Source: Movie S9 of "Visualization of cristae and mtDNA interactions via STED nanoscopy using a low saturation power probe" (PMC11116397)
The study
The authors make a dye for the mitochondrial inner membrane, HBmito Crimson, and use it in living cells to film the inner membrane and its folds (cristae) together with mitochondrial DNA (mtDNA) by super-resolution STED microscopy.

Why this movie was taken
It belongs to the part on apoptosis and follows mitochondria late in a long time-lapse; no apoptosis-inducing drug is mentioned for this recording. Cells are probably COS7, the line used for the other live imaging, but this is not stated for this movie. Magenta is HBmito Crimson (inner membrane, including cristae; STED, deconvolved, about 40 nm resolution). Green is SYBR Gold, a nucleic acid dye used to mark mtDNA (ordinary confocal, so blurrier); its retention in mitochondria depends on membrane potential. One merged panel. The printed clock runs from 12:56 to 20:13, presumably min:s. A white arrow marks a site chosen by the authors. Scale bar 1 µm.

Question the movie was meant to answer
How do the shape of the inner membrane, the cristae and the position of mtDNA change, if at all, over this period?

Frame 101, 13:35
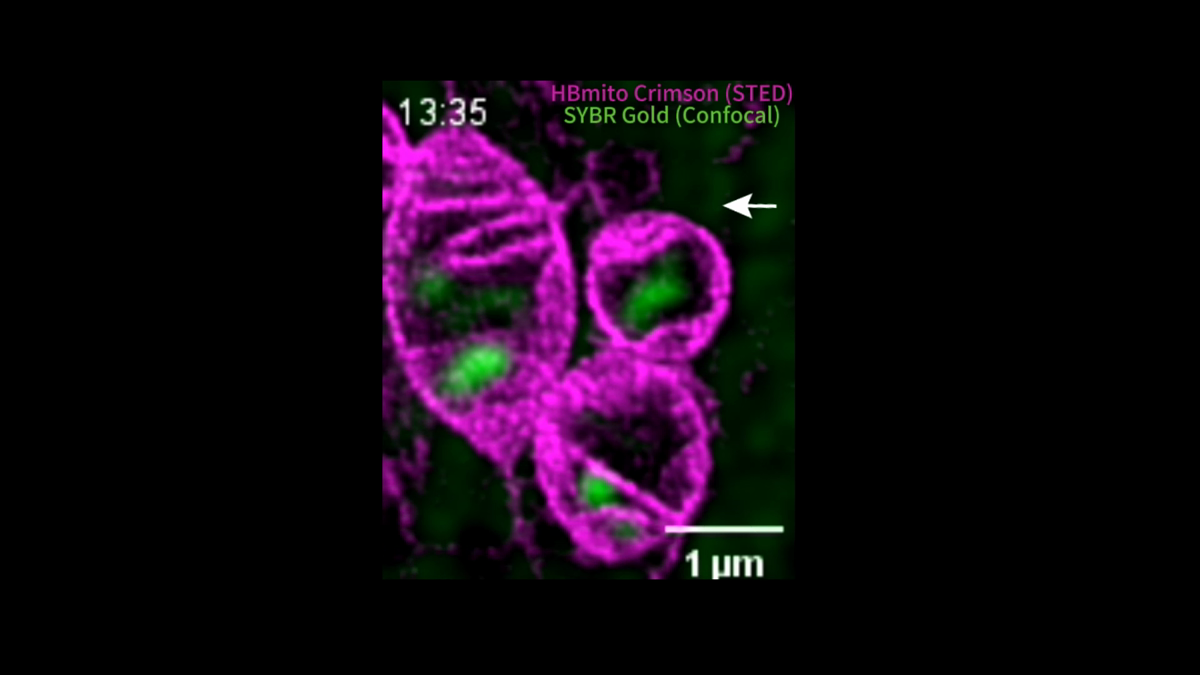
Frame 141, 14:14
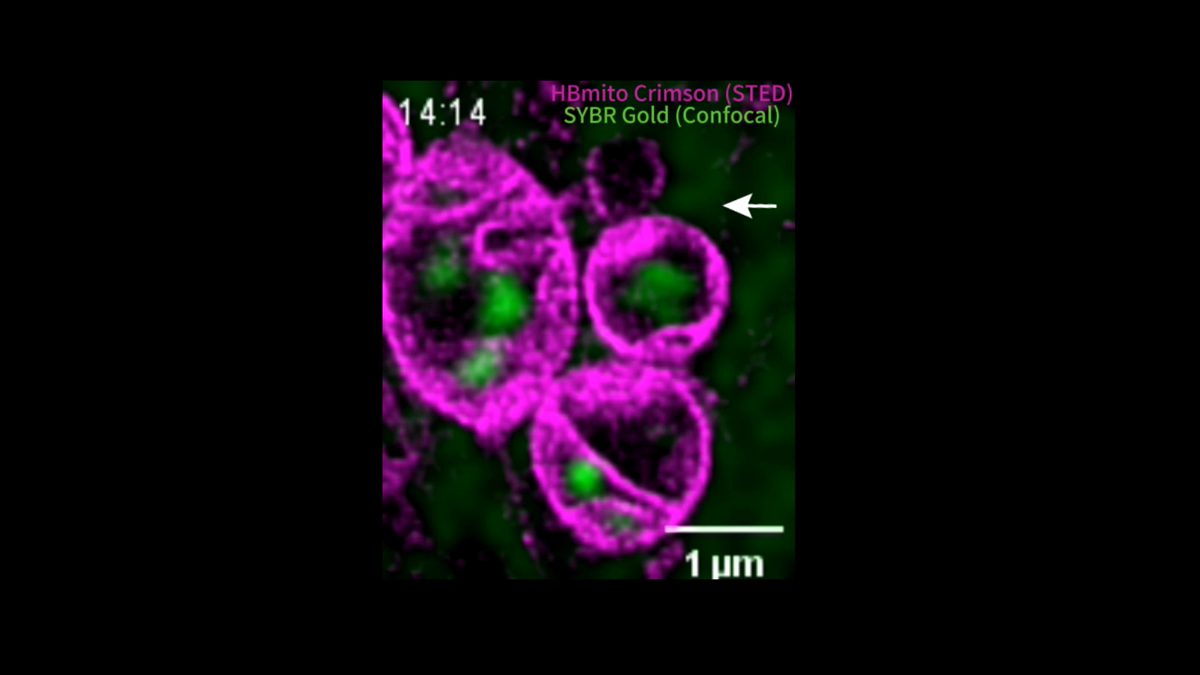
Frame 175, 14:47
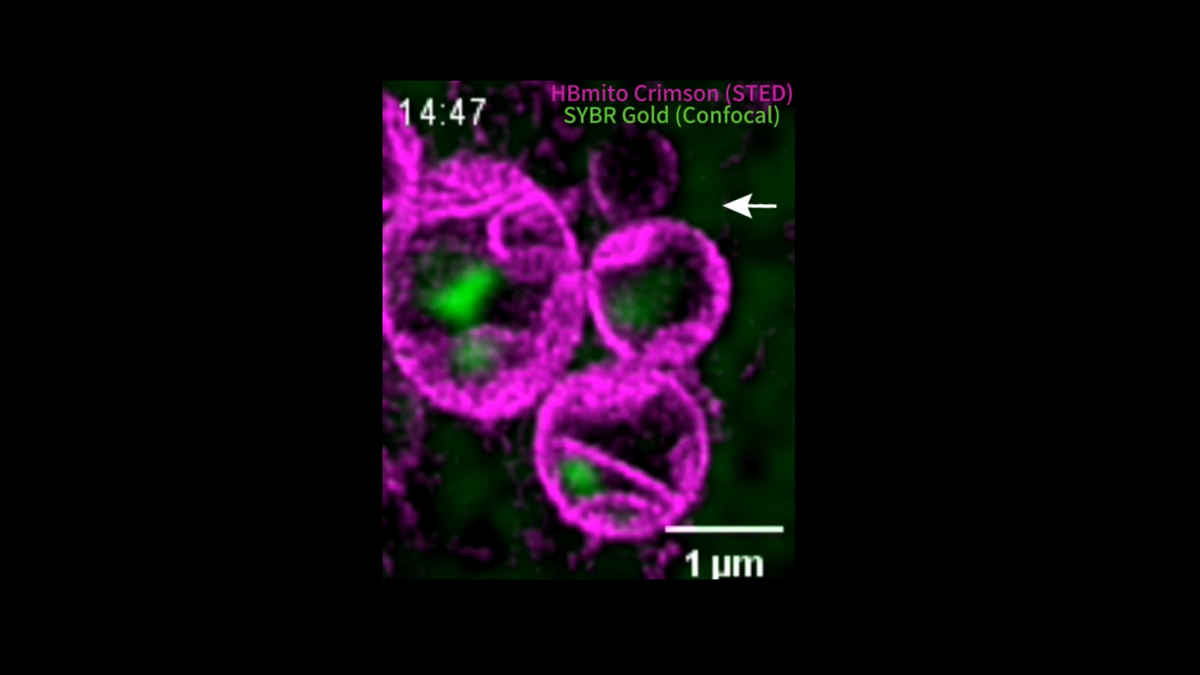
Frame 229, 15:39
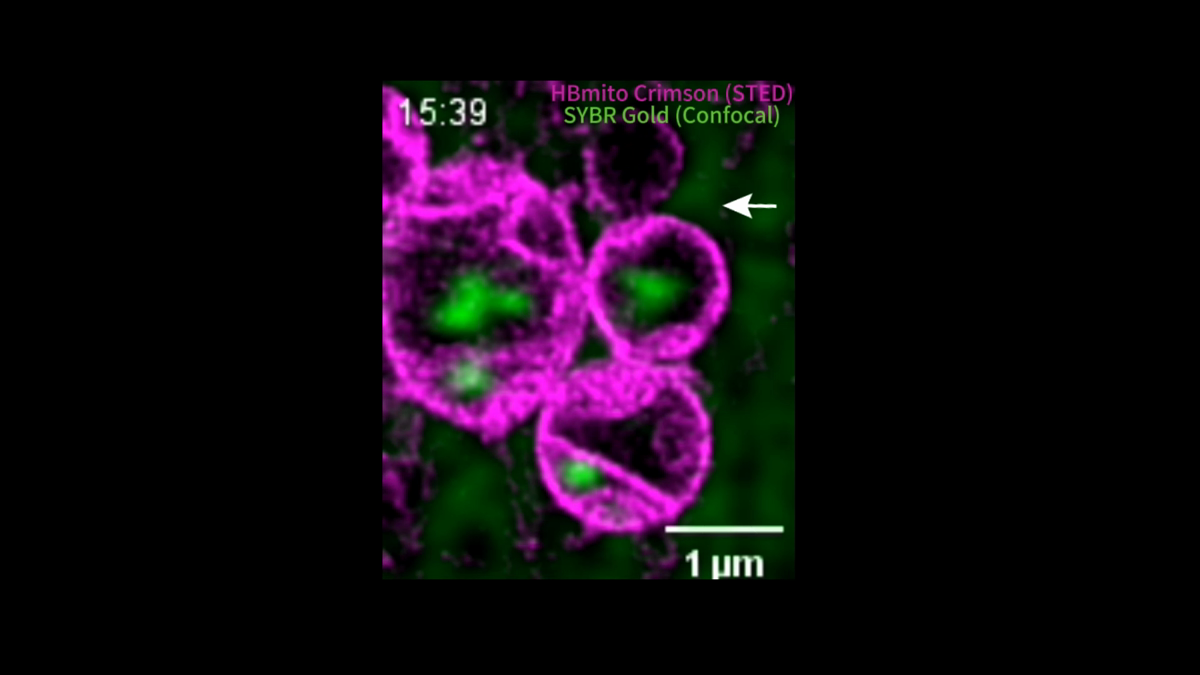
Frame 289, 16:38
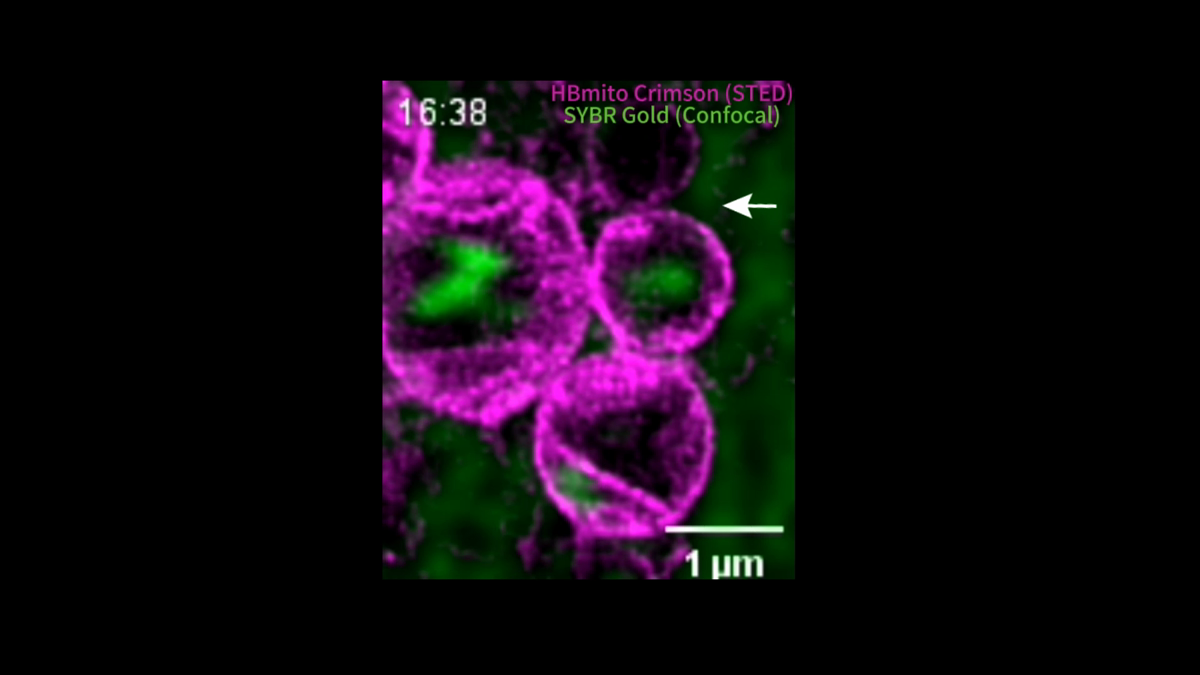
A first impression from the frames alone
The bleb's wall stays much dimmer than the sphere's for minutes, which raises fusion of a separate body as a rival to herniation. Seen: from its appearance the bleb's wall stains clearly more weakly than the sphere's, and the contrast persists from about 13:03 to 18:55 while the sphere keeps a closed wall of its own at the contact. Established: small lipophilic molecules in a continuous fluid membrane usually mix laterally within seconds over about a micrometre. Inference: a hernia continuous with the sphere's inner membrane would be expected to share its dye, unless the dye binds immobile components, the sphere's wall looks brighter because cristae and folds add signal, or deconvolution exaggerates the contrast. The alternative is a depolarised or cristae-free body that swells beside the sphere and fuses with it at 18:55-19:08. This bears directly on the authors' interpretation.

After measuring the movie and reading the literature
Mitochondrial bleb stays dimmer than its neighbour
In one filmed event, a bubble beside a dying mitochondrion keeps an inner-membrane dye signal about a third as strong as its neighbour's for almost six minutes and for roughly 30-50 seconds after the wall between them opens, so dimness alone cannot show that the bubble began as a separate body.

The tests that would settle this cannot be run on a processed video: bleaching recovery, outer-membrane and ER labels, 3D stacks and raw intensities. What follows rests on one event.

A bright spherical mitochondrion acquires a dim bubble that grows beside it and finally receives its DNA. The authors call this herniation of the inner membrane. The first reader argued that a hernia should share the sphere's dye, so lasting contrast suggests a separate body that later fuses.

The contrast is real. In traced outer walls, the bubble's summed signal is 0.32±0.04 of the sphere's before opening, with the sphere brighter in 43 of 43 time points. Clipping understates the difference. The contact wall thins, then collapses at about 18:55-19:14; the nucleoid crosses at 20:00-20:13.

Opening offers a partial test. If the walls join and the dye spreads freely, they should converge within seconds. At the sampled points to 19:47, some 33-52 s later, the ratio was still 0.29-0.33; a simple model with D of 0.01 µm2/s predicts 0.54 after 20 s. So, in this event, brightness does not reliably report continuity. That weakens the reader's premise but does not prove herniation: membrane joining itself is inferred from the outline, and I found no positive control in which a dim and a bright membrane equalise (a check was uninformative).

Some measurements go against my reading. After opening the ratio rises to 0.44 over the last four points, above any four-point mean before it (0.36), and the rise spares the far wall. Slow sharing after fusion would look like this. The contact appears closed for almost six minutes, and no neck is resolved.

Unequal signal within one membrane could come from layered cristae in the sphere's wider wall, or from the dye's chloride quenching and lipid activation; both are untested, and two layers would explain only a factor of two. A dim lobe on a bright body also appears in the older herniation panel reproduced in Fig. S13e, with mixed labels.

A third possibility is swollen non-mitochondrial membrane. In Movie S10 dim spheres inflate from dim tubules without visible mtDNA, and the S9 bubble also starts beside dim reticulum. Opening with mtDNA entry was found in none of three other movies.

I favour herniation with unequal dye signal (50%), then fusion of a mitochondrial body (25%), non-mitochondrial swelling (20%) and artefact (5%). Fig. 5c shows the event without intensity or continuity analysis. The observation stands; dimness as evidence for fusion does not, while the closed contact and abrupt opening keep fusion possible.

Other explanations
1. Separate weakly stained, cristae-free mitochondrial body that swells and fuses at 18:55-19:14 (about 25%). For: closed contact, abrupt opening, no convergence for minutes before it and a late rise after it. Against: freely mobile dye should equalise sooner. A planar model predicts 0.54 at 20 s for D = 0.01 µm2/s and 0.62 for 0.1; 0.29-0.33 was measured at sampled points to 19:47. D near 0.001 (0.45 at 60 s) roughly fits the late rise, so slow dye keeps this rival alive. The model has no positive control: no movie opened shows a dim and a bright membrane equalising.

2. Swollen non-mitochondrial membrane (ER-like or vacuole) that touches, overlaps or joins the sphere (about 20%). For: in S10 dim spheres inflate from dim tubules with no mtDNA in the frames viewed; the S9 bleb starts at dim reticulum and a second dim body appears at the bottom edge. Against: contact wall disappears, outline becomes one, nucleoid moves in. No ER label.

3. Clipping, deconvolution or focus artefact (about 5%). Against: clipping compresses contrast, and the ratio is stable across 43 time points. Huygens effects cannot be tested without raw data.

An out-of-plane neck belongs to the favoured explanation; a left-hand strand linking nub, bleb and sphere is a candidate, not shown.

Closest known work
Nearest opened: PMC11116397 (source): same event, called herniation. Left as new: the measured contrast, the timing of contact opening, and that the contrast outlasts opening in 1 event.
McArthur 2018 Science: NOT opened; only its panel reproduced in Fig. S13e. Same dim lobe with TFAM on a bright body; differs in mixed outer and inner membrane labels, which could themselves make a hernia dim, and single image.
PMC6120664 (opened, passages): live inner-membrane extrusion through widening outer-membrane pores; no wall-intensity or continuity test in passages read.
PMC6361589 (opened, passages): cryo-ET of Bax ruptures; altered ATP synthase assembly on exposed inner membrane and mitochondria with multiple matrices, precedents for unequal composition and internal partitions; no dye.
PMC7616637 (opened, passages): small VDAC1-dependent inner-membrane hernias, NAO and TMRE positive.
PMC6856616 (opened, passages): segments of one inner membrane differ in potential-dye signal; different dye.
PMC11385563 (opened, passages): commentary on the source; does not raise the question in passages read.
PMC8901441 (opened, passages): BAX/BAK pore growth; no contrast measured in passages read.

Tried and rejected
Display clipping as cause: rejected, it reduces contrast. Fast free mixing after opening: not seen at sampled points to 19:47, though a late rise follows. S6 normal fusion as a dye-mixing control: partners already similarly bright, so uninformative. Sphere size and membrane budget: circle fits jumped, no claim made. Step width before opening: unreliable because the traced path runs round the contact notch; the post-opening width (0.07-0.18 µm, group averages) is therefore given only as a rough value.

